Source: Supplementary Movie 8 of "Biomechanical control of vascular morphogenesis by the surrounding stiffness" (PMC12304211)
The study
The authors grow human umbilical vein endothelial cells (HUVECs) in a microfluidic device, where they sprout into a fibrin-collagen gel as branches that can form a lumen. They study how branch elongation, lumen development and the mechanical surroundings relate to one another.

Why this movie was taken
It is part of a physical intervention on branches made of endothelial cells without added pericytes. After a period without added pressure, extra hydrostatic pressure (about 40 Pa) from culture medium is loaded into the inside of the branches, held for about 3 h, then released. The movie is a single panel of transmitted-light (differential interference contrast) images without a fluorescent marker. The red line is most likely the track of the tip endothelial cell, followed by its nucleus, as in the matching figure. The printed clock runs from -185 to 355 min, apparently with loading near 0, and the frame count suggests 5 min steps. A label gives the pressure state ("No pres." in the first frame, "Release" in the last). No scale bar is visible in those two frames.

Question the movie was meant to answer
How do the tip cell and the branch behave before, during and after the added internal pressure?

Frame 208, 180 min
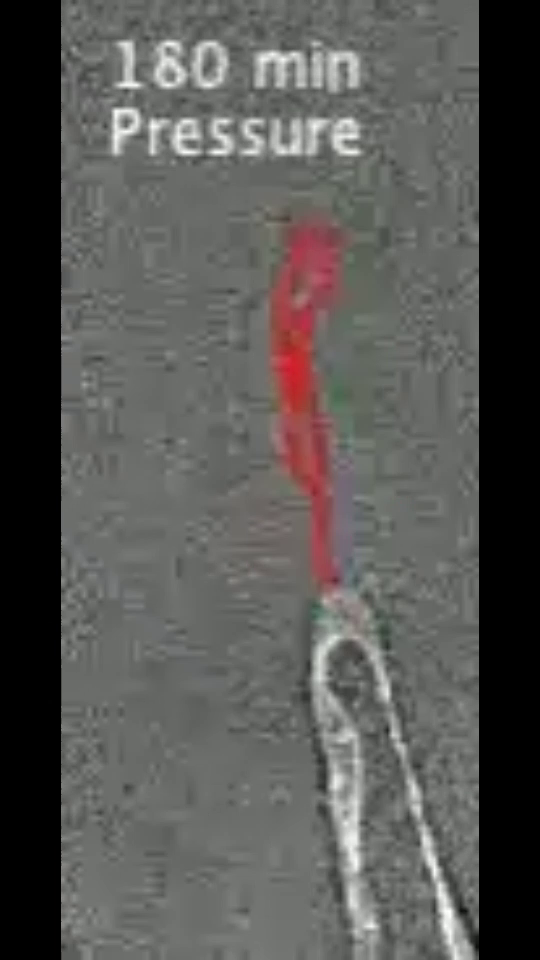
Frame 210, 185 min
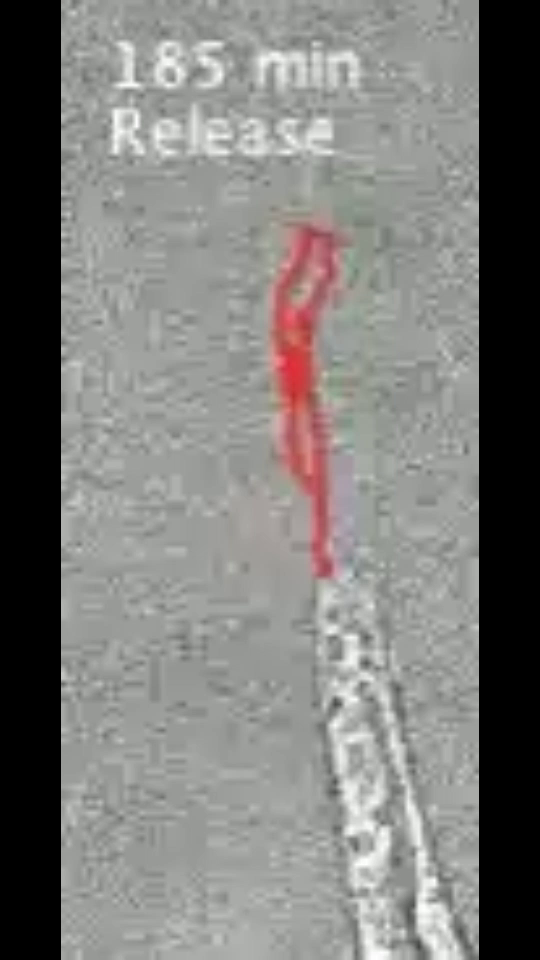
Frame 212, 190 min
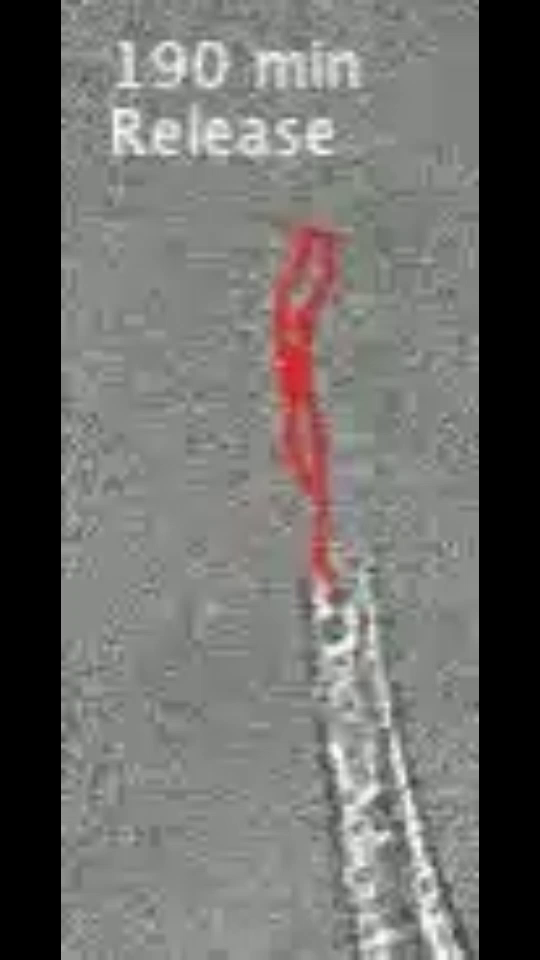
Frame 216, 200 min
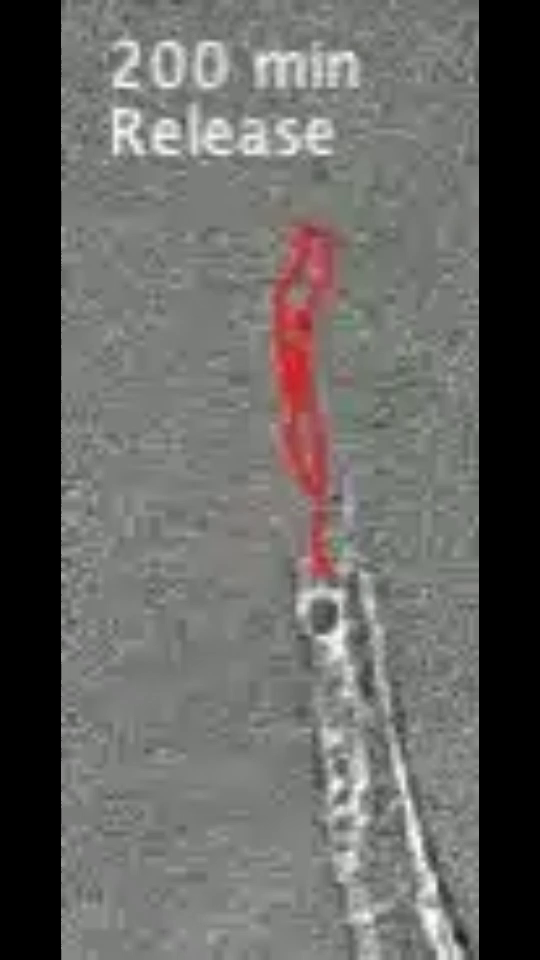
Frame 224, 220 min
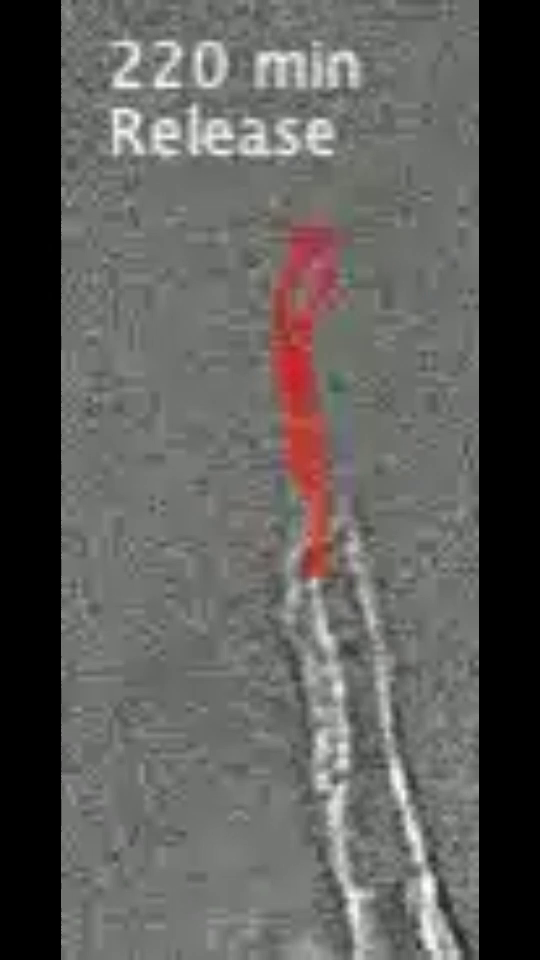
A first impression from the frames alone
Dark pockets appear in the cells within 5 min of unloading and resolve over about half an hour. The smooth thick wall at 180 min becomes coarse, with many small dark spaces and bright rims, at 185 min. These persist through 200 and 215 min and are largely gone by about 230 min. Established knowledge: cells that suddenly lose membrane tension or spread area can store excess membrane as invaginations or vacuole-like dilations, later resorbed. Inference: the stretched endothelium may dispose of excess membrane and trapped fluid this way, and the pockets could even seed the re-opening lumen. This would be a distinct unloading response, not just recoil.

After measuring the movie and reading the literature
Sprout wall turns bubbly after pressure drops
In one of the two pressure-release movies, a growing vessel sprout narrowed within 5 minutes of losing its extra pressure and one side came to look full of small dark pockets, which faded over about 35 to 45 minutes; what the pockets are is untested, and similar compartments also appear without a pressure drop.

The sprout is a thin endothelial tube held open by fluid pressure. About 40 Pa of extra pressure is kept inside it for three hours and then removed. The first reader saw dark pockets fill the wall straight after release. In this one branch that is visible. At 180 min the left wall is a smooth bright band beside an open, round-ended lumen; one acquisition later the lumen end is gone and the left side is coarse, with bright-rimmed dark spaces. They persist to about 210-215 min and have mostly faded by 230-235 min. In the same 5 min step the branch narrows from 91 to 68 px and the lumen gap halves; the gap recovers by 215-220 min.

Numbers for the pockets themselves are weaker. Relative wall texture peaks after release (0.142 at 195-200 min, against 0.101 late in loading), but was 0.119 early under pressure, raw texture was high at 165 and 180 min, dark-pixel fraction did not rise at 185-190 min, and automatic counts failed. The claim rests on the images and the width change.

Illumination jumps at release, but a smaller jump at loading gave no pockets. A focus step cannot be excluded; the mostly sharp opposite wall and the change in width argue that it is not the whole story.

What the pockets are is untested. There is no membrane or fluid label, and DIC cannot separate vacuoles from clefts between cells or folds of a collapsed lumen. The simplest account is mechanical: the tube recoils, cells crowd, and fluid and slack membrane are trapped until the tube refills.

The test for a distinct unloading response came out against it. A clear onset at release occurs in 1 of 2 release movies; in the second-cycle movie similar compartments exist under pressure and persist, and the printed release example shows none. The stalk before loading is already grainy with a ring-shaped space, and vacuole-like spaces form without intervention. The single low-contrast control shows nothing at the matching clock. The pockets do not clearly seed the lumen: a slit beside them remains and widens.

The paper reports shrinkage on release and prints the 185 min frame, but no mention of pockets was found; the images of Supplementary Figs. 6 and 7 were not opened. Stretch release is known to make membrane invaginations in single cells, smaller and gone in 2-3 min; giant vacuoles respond to pressure in the opposite direction. This is probably an ordinary case of a known kind, seen clearly once. A luminal dye plus a membrane label through release would settle it.

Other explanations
(1) True intracellular invaginations or vacuole-like dilations from excess membrane (about 15%). For: speed of onset, reversibility, rimmed look. Against: published stretch-release reservoirs are 0.5-1 um and resorb in about 2 min, and dilations are about 2 um and go within about 3 min; here the ring is about 7 um and pockets last about 35-45 min. Untested: no membrane label. (2) Ordinary thick, granular stalk texture and spontaneous lumen-forming vacuoles (about 15%). For: grainy pre-load stalk with a ring, compartments in Movie 10 before release, spontaneous spaces in Movies 3-4 and the paper text. Against: onset in one step at release, and relative texture above the pre-load level (0.142 against 0.084). (3) Focus or contrast change at the intervention (about 10%). For: brightness jump at release; a focus step cannot be excluded, and part of the right wall is also speckled low in the frame at 185 min. Against: the loading jump gave no pockets, texture stays high while brightness decays, most of the opposite wall stays a sharp line, and width changes too. (4) Video compression or noise: unlikely alone, as the tip ring persists over several independent acquisitions and background texture is flat.

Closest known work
Nearest: PMC4490354 (opened): releasing stretch on adherent cells makes membrane reservoirs at once, and water confinement makes vacuole-like dilations; both resorb actively in minutes. Same: rapid appearance on unloading and later loss. Left as new: only the setting (a 3D endothelial sprout losing luminal pressure) and, if they were membrane structures, larger size and longer life. PMC9944300 (opened): giant vacuoles in Schlemm's canal endothelium as inverse blebs grow WITH a pressure drop across the wall and shrink on its removal. Same: reversible endothelial vacuoles tied to pressure. Differs: opposite pressure dependence. PMC9098626 (opened), same on-chip system: loaded vessels shrink at once on release and re-elongate; the passages found do not mention pockets; its release movies were not available here. PMC12304211 (opened, source): spontaneous vacuole-like lumen fusion. Seen only as abstracts: PMC7603353 and PMC7307772 (blebbing; vacuole-based lumen formation).

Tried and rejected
Two automated pocket counters: the first used a wrong background box that included the black border; the second picked up noise around all edges, counting 41 at 180 min, 26 at 185 and 38 at 190, so no rise at release. A first texture measure included the lumen end and was already high at 180 min (0.187). Absolute dark-pixel fraction did not separate the phases. Automatic ring tracking near the tip jumped between features and did not show the ring's loss; only its 200 min radius is used, where it agrees with the image. The idea that pockets seed the reopening lumen was not supported.

